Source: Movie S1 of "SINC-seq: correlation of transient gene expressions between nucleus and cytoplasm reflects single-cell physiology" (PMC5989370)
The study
The authors built a microfluidic chip meant to separate the cytoplasmic RNA of one cell from its nucleus, so that the two can be sequenced separately. The cells are K562 human leukaemia cells.

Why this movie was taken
It is part of the basic description of the chip. One cell is brought by pressure-driven flow to a hydrodynamic trap, a narrowing 3 µm wide, near the junction of three microchannels. Voltages are then applied through electrodes in the inlet, waste and outlet wells, with buffers chosen for isotachophoresis, which focuses charged molecules at the boundary between two buffers. The greyscale signal is SYBR Green II fluorescence, a nucleic acid stain used here to visualise RNA. Single panel; the field of view differs between the first and last frames. A printed clock runs from 00:00 to 00:20, probably minutes:seconds. There is no scale bar; channels are nominally 50 µm wide.

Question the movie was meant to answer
What happens to the stained material of a trapped cell when the electric field is applied, where is it found over time, and how fast does this happen?

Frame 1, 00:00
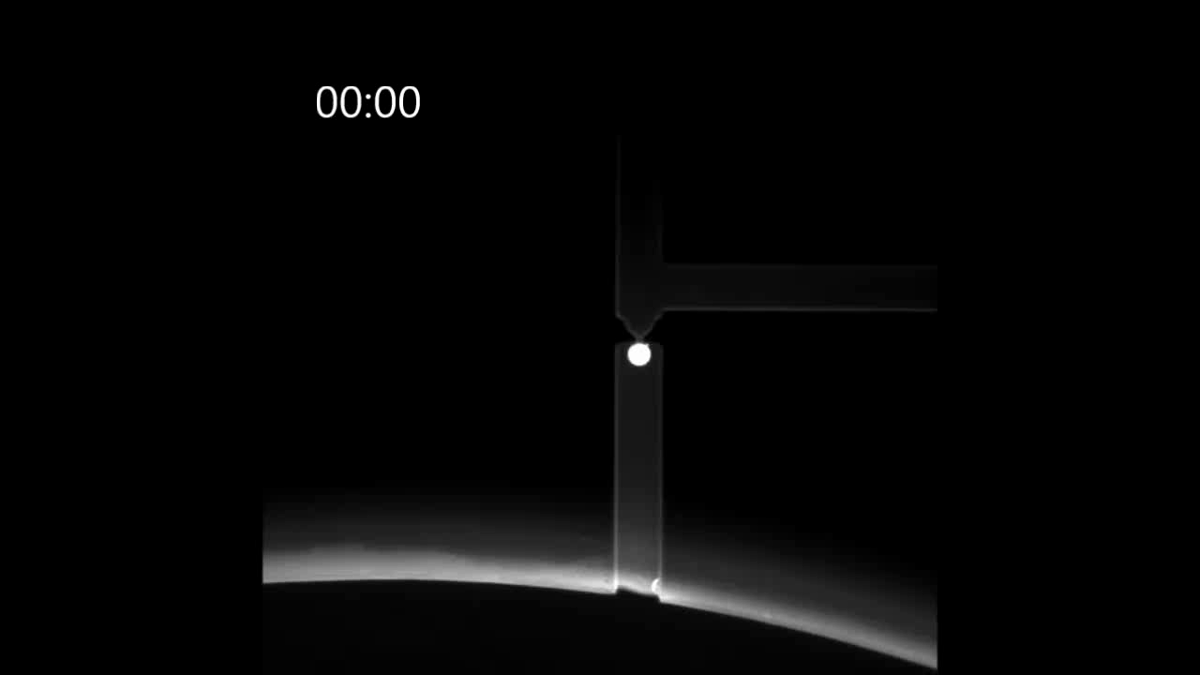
A single K562 leukaemia cell sits against a 3 µm constriction, with its plasma membrane apparently still holding its nucleic acids in. Cytoplasmic RNA and nuclear DNA and RNA are all polyanions, but they are packaged differently: the cytoplasmic pool lies just beneath the plasma membrane, while chromatin is held inside a large nucleus with its own envelope and lamina. The constriction should concentrate the electric field on the cell. In other electroporation work, a field of this kind permeabilises the plasma membrane within milliseconds to seconds. Released RNA would then migrate toward the anode and be focused between faster leading ions and slower trailing ions, while the nucleus, too large for the gap, would probably stay behind. The experiment tests whether the two pools separate this way, and how fast.

At 00:00 the SYBR Green II signal fills one compact, round body on the inlet side of the trap, with no plume or band in the channels beyond it, so there is no sign of lysis or RNA export yet. The cell is saturated and the dye also binds DNA, so nucleus and cytoplasm cannot be told apart. The weak channel glow is probably unbound dye, brighter near the inlet well.

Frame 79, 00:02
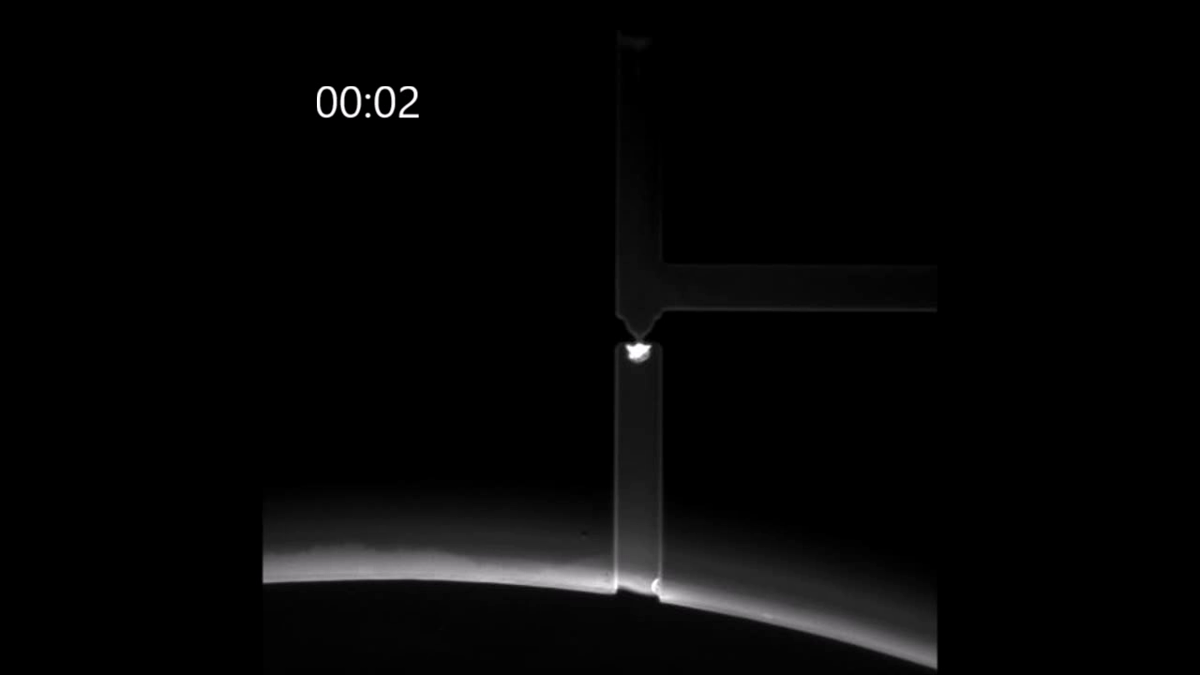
The cell loses its plasma membrane barrier abruptly, and part of its nucleic acid leaves through the trap while the rest stays behind. Leakage comes first: at about 1.2 s stain enters the gap while the cell still looks round, and by 1.4 s a dense SYBR Green II plume fills the funnel beyond. Only then does the body, already dimmer on the side away from the gap, lose its round outline and shrink against the trap over the next half second or so. The membrane therefore probably breaks first where it faces the gap, where the field should be strongest, and the cell deflates afterwards. Electrical lysis is likely, though the movie does not mark when the voltage came on.

A thin, faint band, first clear at 1.8 s, runs down the straight channel well ahead of the plume at about 185 µm/s and is some 300 µm from the trap by the end of this interval. It is probably the isotachophoresis front, not the plume itself. A stained fleck from the plume follows at about 290 µm/s and closes on the band, which brightens as it goes: released material, probably cytoplasmic RNA, catches up with the front and begins to collect there. The retained body is probably the nucleus, its polyanionic chromatin pulled against a gap it cannot pass.

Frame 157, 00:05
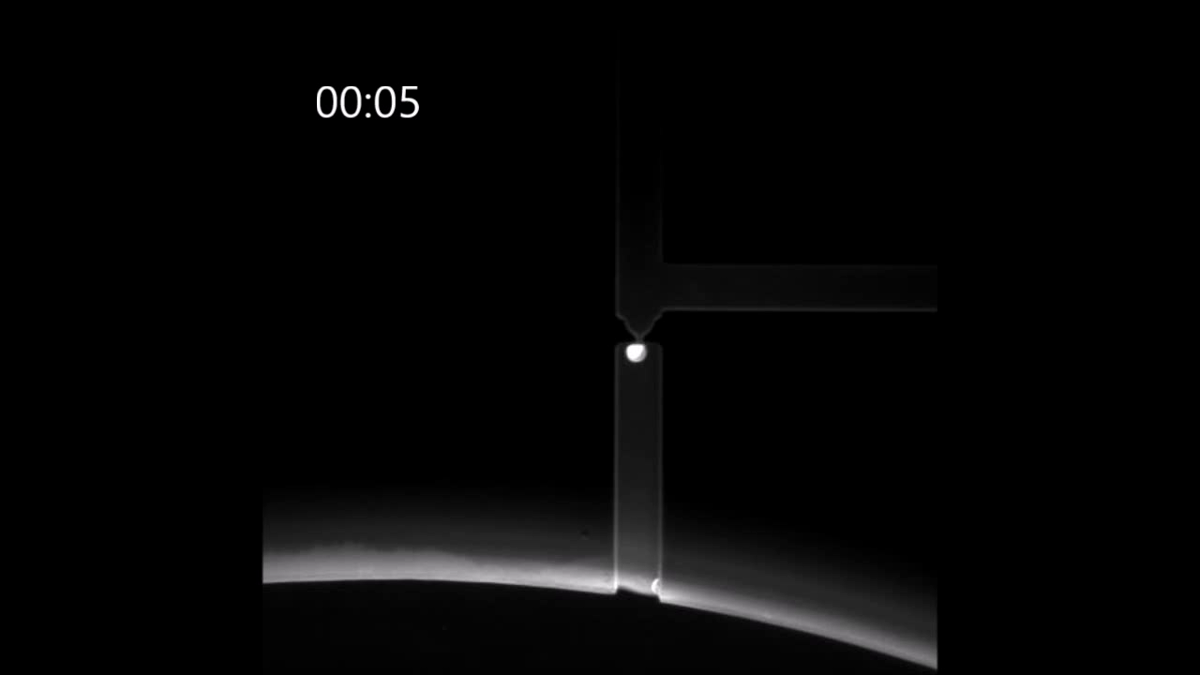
The released nucleic acid gathers into the moving front, and the cell finishes its visible export within about three seconds of lysis. Just before the band leaves the field, still within the 00:02 second, the faster fleck reaches it and the band's centre brightens. Isotachophoresis would do this: material in the high-field zone behind the boundary outruns it and is held on arrival. The diffuse SYBR Green II trail behind the band then thins steadily, and by about 00:04 the straight channel is back to its starting level or slightly below. No second plume follows, so export is a burst with a short tail, although slow loss too dim to detect remains possible.

The retained, strongly stained body, most likely the nucleus, never passes the 3 µm opening, but it is not still. It switches between compact and ragged outlines, with projections along the trap wall and a dimmer lobe that comes and goes. The nucleus may be tumbling or deforming as electrophoretic pull toward the gap competes with local flow. The dim lobe could be cytoplasmic remnants or loosened chromatin. By 00:05 the body looks rounder, but it had rounded briefly before, so it may not have settled. Its saturated signal cannot show whether nuclear RNA is being lost.

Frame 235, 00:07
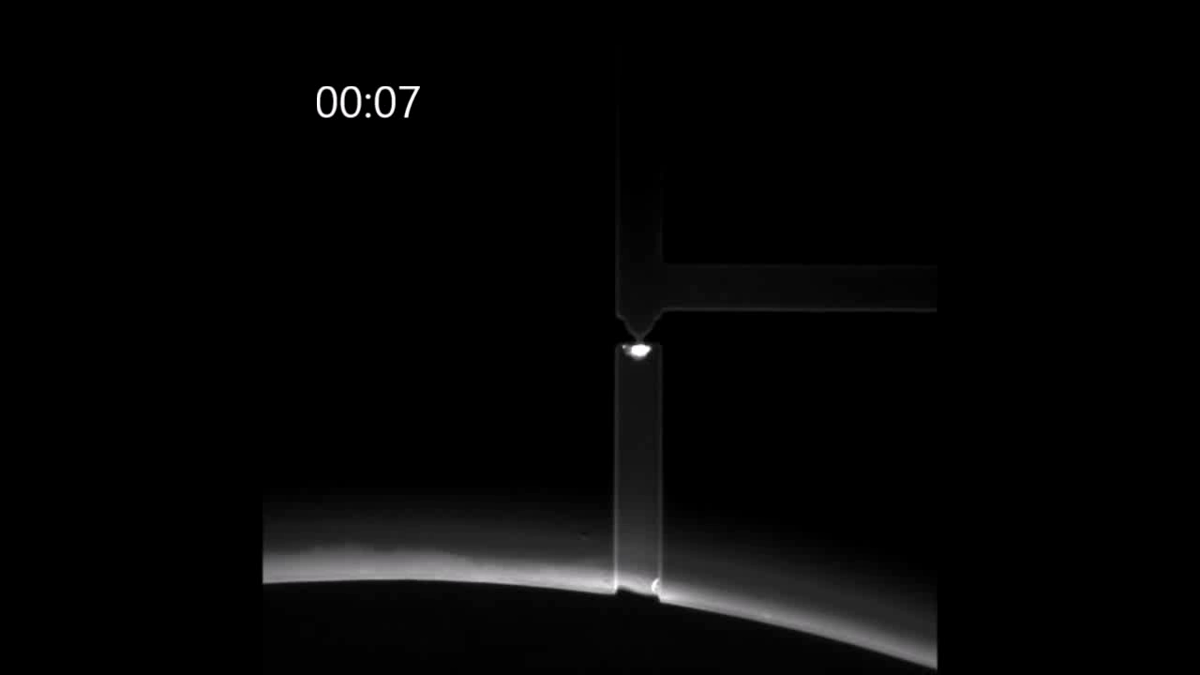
The retained body, still most likely the nucleus, stays confined at the 3 µm gap and keeps moving without reaching a stable shape. The rounded form at 00:05 did not last. Within about two seconds the body becomes broad and lobed, then compact, then a teardrop tapering toward the gap, and by 00:07 a flat, bright cap against the trap wall with small stained projections beside it. Because these forms reverse, they fit a soft or uneven body that is tumbling and being squeezed better than steady disintegration. Electrophoretic pull on its chromatin probably competes with electroosmotic or recirculating flow at the constriction, while the teardrop suggests a brief tether at the gap.

No new SYBR Green II plume or band appears beyond the trap, which supports a brief early release followed by retention. The projections could be loosened chromatin or cytoplasmic remnants, so retention does not prove an intact nuclear envelope.

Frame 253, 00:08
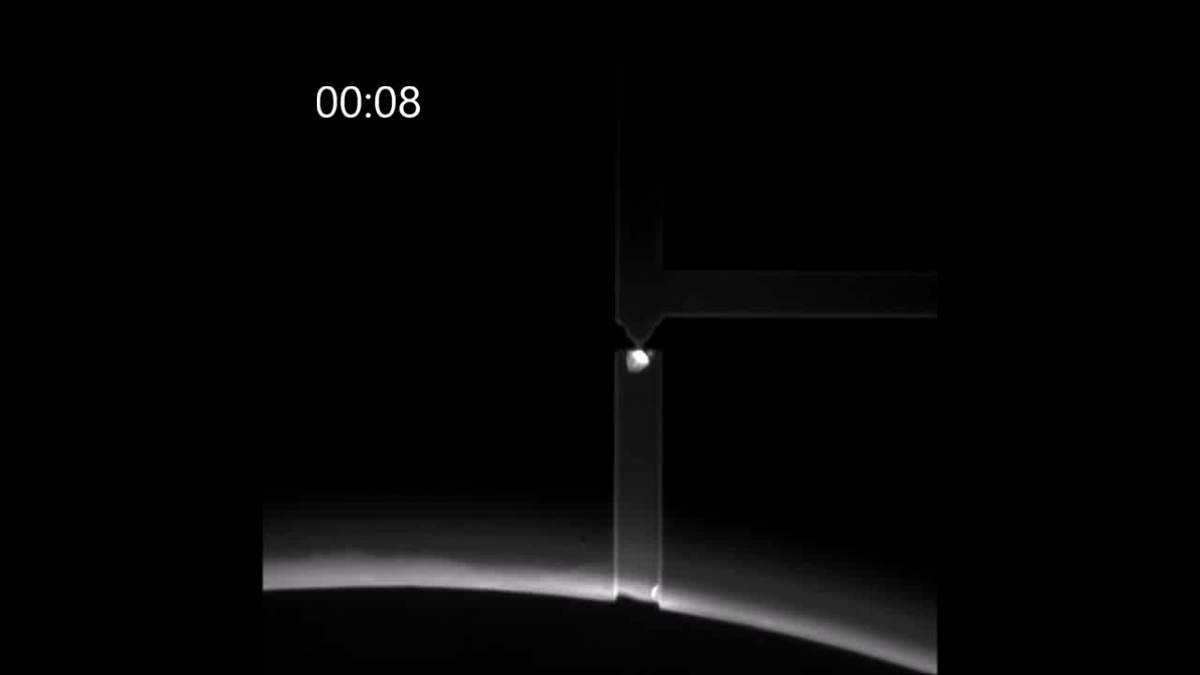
The retained body, still most likely the nucleus, swings or springs back from its flattened state instead of being drawn through the gap. Within about half a second the cap against the trap wall becomes a compact block slightly off-centre, then a rounder body about 30 µm across, and by the end of the interval a somewhat smaller one, with a bright part near the gap and a dimmer lobe behind.

As the body opens out, part of it is no longer saturated, revealing uneven SYBR Green II staining. This could be a flattened, rotating nucleus seen from another side, elastic recoil of chromatin and lamina, or brief swelling. Its apparent area roughly halves and recovers within a few tenths of a second, which rotation explains more easily than volume change. At its widest it looks at least as large as the whole cell did at the start. It may therefore be a nucleus swollen in the new buffer, as isolated human lymphoblast nuclei swell rapidly in low salt (PMC8933507), or one that still carries cytoplasmic remnants. Glare exaggerates size, but less in the unsaturated part.

No plume appears beyond the trap, so the dimming looks more like redistribution than export. A faint stained fragment remains beside the gap, possibly shed chromatin or cell debris.

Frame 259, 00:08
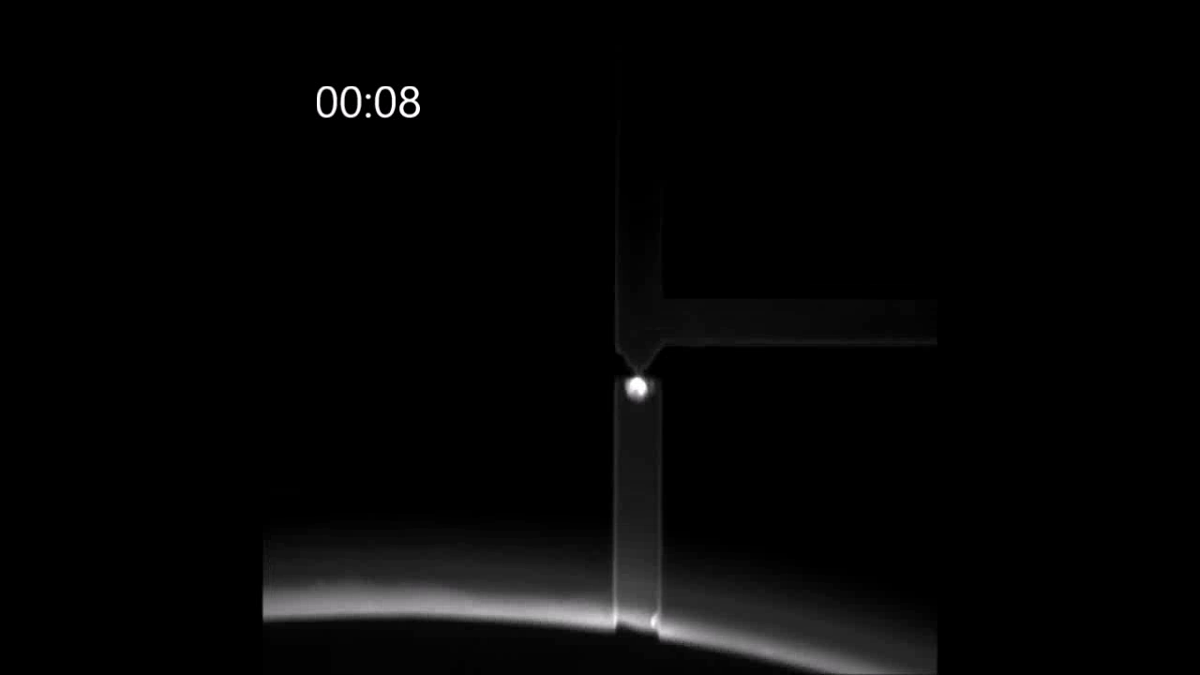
The retained body, still most likely the nucleus, remains held at the gap while the whole chip begins to shift in the field. The trap, channels and inlet well edge all move together, so this is the stage or view moving, not the nucleus migrating. Relative to the gap, the body only changes from an angular form with a dimmer lobe on one side to a rounder one, with its strongest SYBR Green II signal still toward the gap and a dim notch and fringe behind.

This fits a small rotation or elastic rounding of a soft nucleus, although motion blur could contribute to the smoother outline. No plume or band appears beyond the trap, and the faint fragment beside the gap persists, so there is no sign of renewed nucleic acid export. The view is moving toward the channels beyond the trap, perhaps to follow the released RNA, which is not visible here.

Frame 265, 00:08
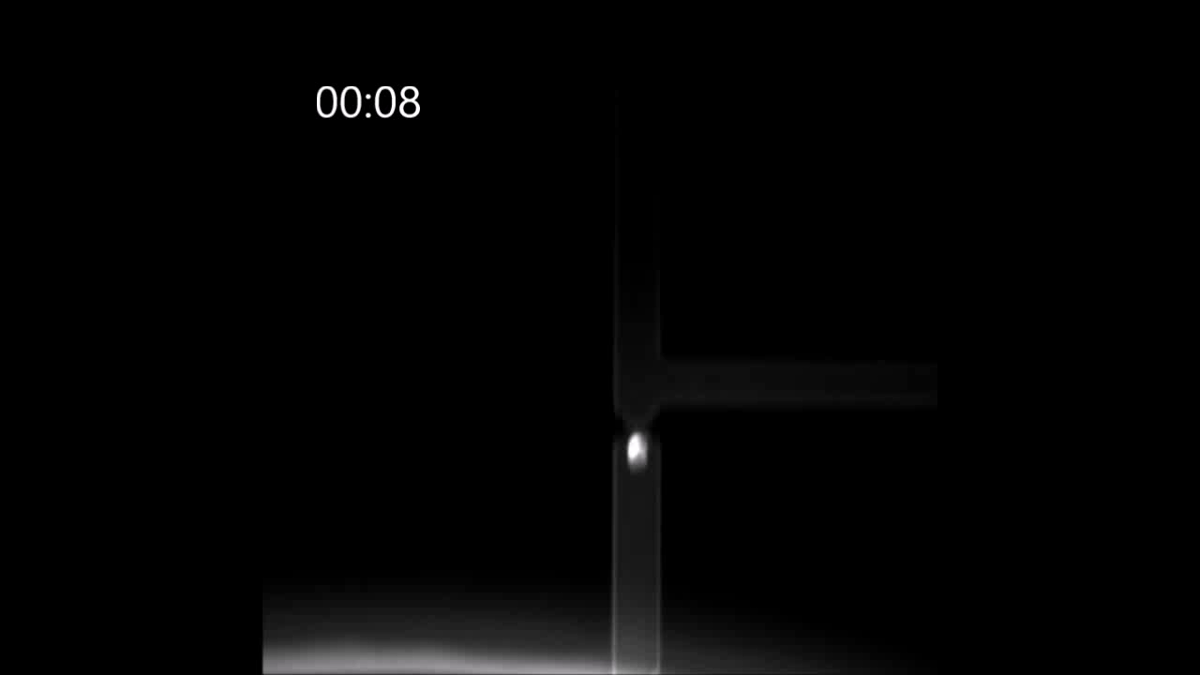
The retained body, still most likely the nucleus, stays at the inlet side of the gap while the view shifts further along the chip. The trap, channels and well edge have all moved by about the same amount as the body, so it has not migrated through the chip.

The body now looks longer along the channel and narrower across it, but blur from the stage motion, which also smears the channel edges, could produce much of that elongation. Its SYBR Green II signal remains uneven, with a bright lobe to one side and a dimmer flank and tail. That is compatible with a small rotation of a soft, unevenly stained nucleus, but does not establish stretching. The faint fragment beside the gap is no longer resolved, which blur alone could explain.

No plume or band appears beyond the trap, so nothing here indicates renewed export, although a faint one could be lost in the motion.

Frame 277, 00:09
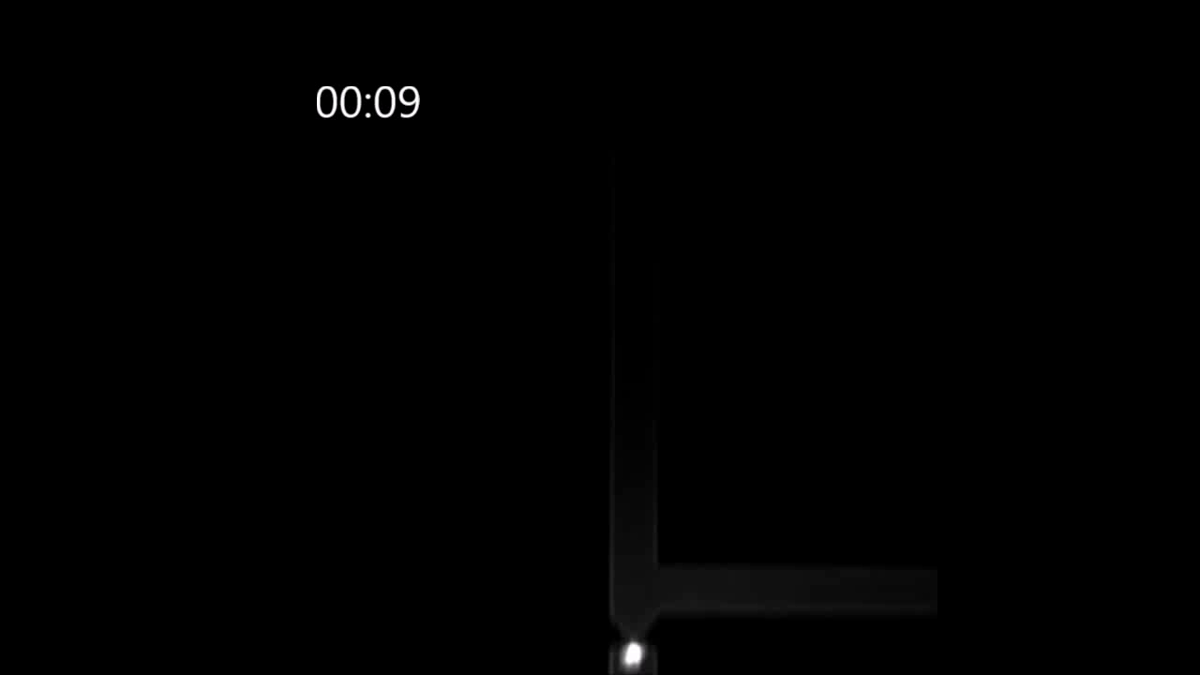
The retained body, still most likely the nucleus, stays held at the inlet side of the gap as the view follows the straight channel away from it. It moves with the trap and side channel, so it has not migrated. While the view moves fast it looks longer and dimmer, but once the channel edges sharpen it is compact and bright again, directly against the gap, with a slight tilt and a dim fringe. This supports blur as the main cause of the earlier elongation, and the brief dimming is not evidence of lost nucleic acid. The tilt could be a small rotation.

Roughly 0.7 mm of straight channel beyond the trap now shows no SYBR Green II band, and the side channel has no plume. At its earlier speed of about 185 µm/s, the released RNA would be about 1.5 mm away, so its absence here fits continued transport, although dispersal below detection is also possible.

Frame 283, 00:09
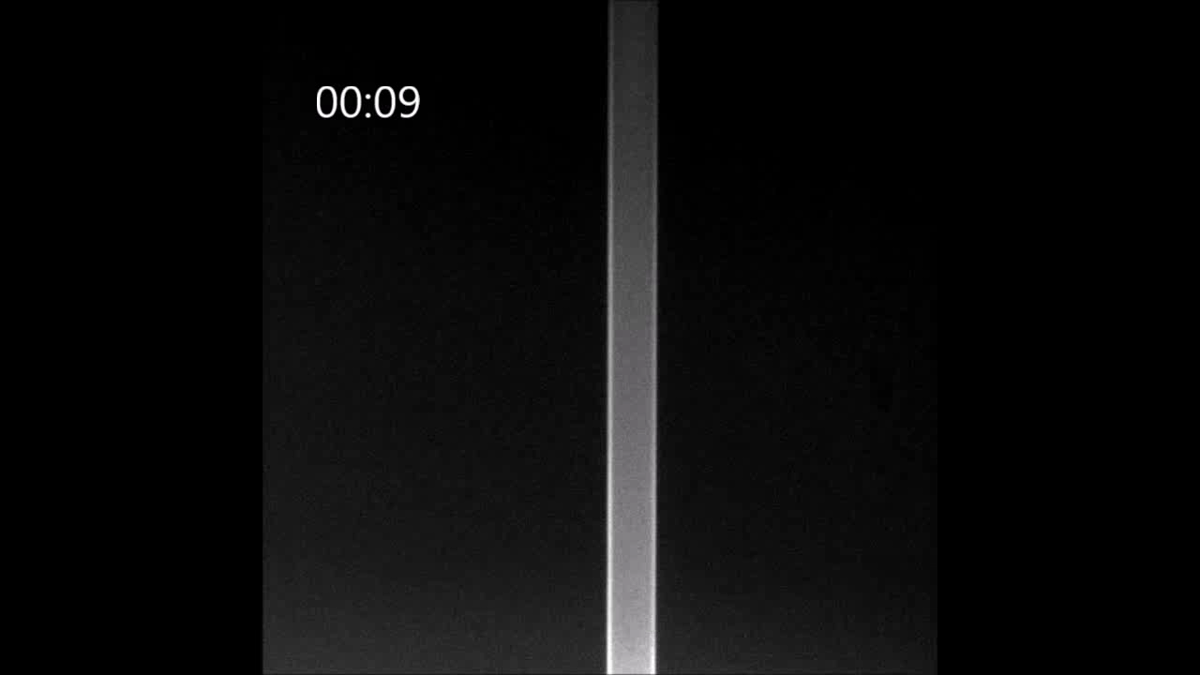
The released RNA is still not in view. The straight channel, followed further from the trap, now holds a smooth SYBR Green II glow with no discrete band, so this segment shows no focused cytoplasmic RNA. The retained body, probably the nucleus, has left the field with the trap, so its state cannot be followed here.

The sudden brightening of the channel is most likely a rescaled camera or display, because the surroundings brighten and turn grainy too once the saturated body is out of view. It should not be read as a surge of released RNA. The glow declines steadily away from the trap, as it did more faintly before, and the surroundings also dim in that direction. Unbound dye plus stray light from the trap side probably accounts for this, although a dilute trail of slower nucleic acid cannot be excluded. The higher sensitivity should make a focused band easier to detect farther along.

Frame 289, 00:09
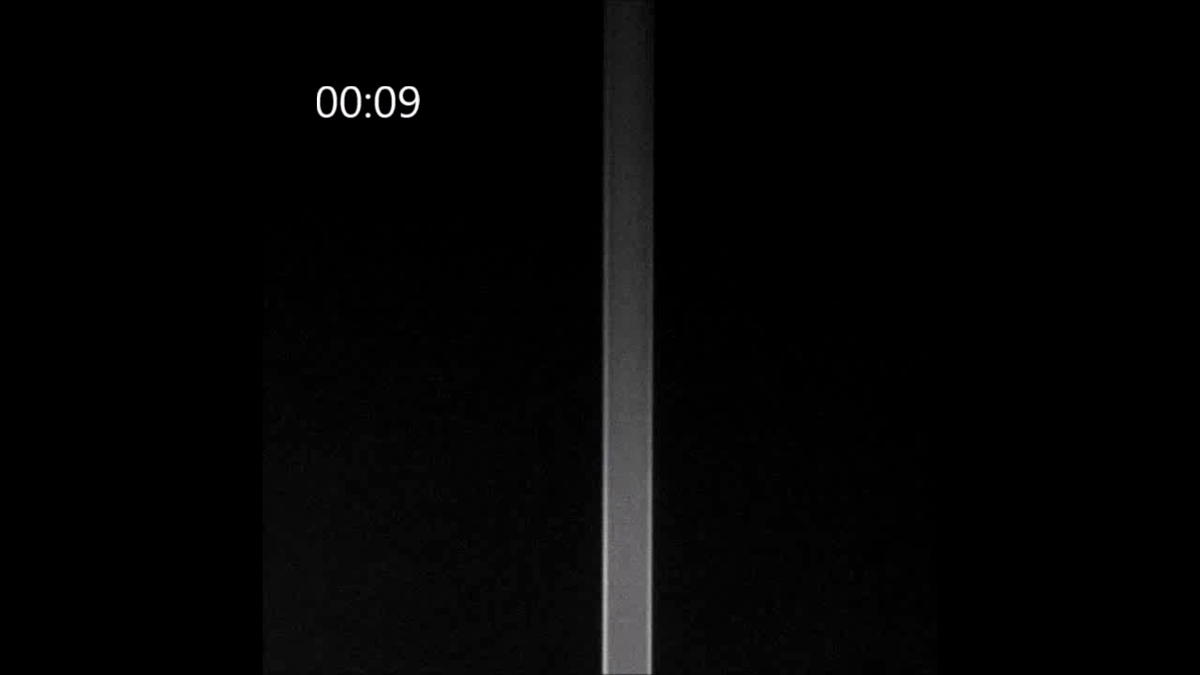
The released RNA has still not been reached. This stretch of channel, apparently farther from the trap, holds only a smooth SYBR Green II glow that fades with distance, with no band or sharp step in staining. If the cytoplasmic RNA is still focused, it is probably farther toward the anode, as its early speed would predict, but a band dispersed below detection would look the same.

The channel is dimmer throughout than a moment ago, and the surroundings have darkened almost to black. As the view is probably still moving, this is better read as a dimmer position, with less stray light from the trap side, than as nucleic acid draining away. The channel remains well above its surroundings, so some stain is probably in the fluid itself, most simply as unbound dye. The smooth decline does not show whether any slow-moving RNA trails within it. The nucleus remains out of view.

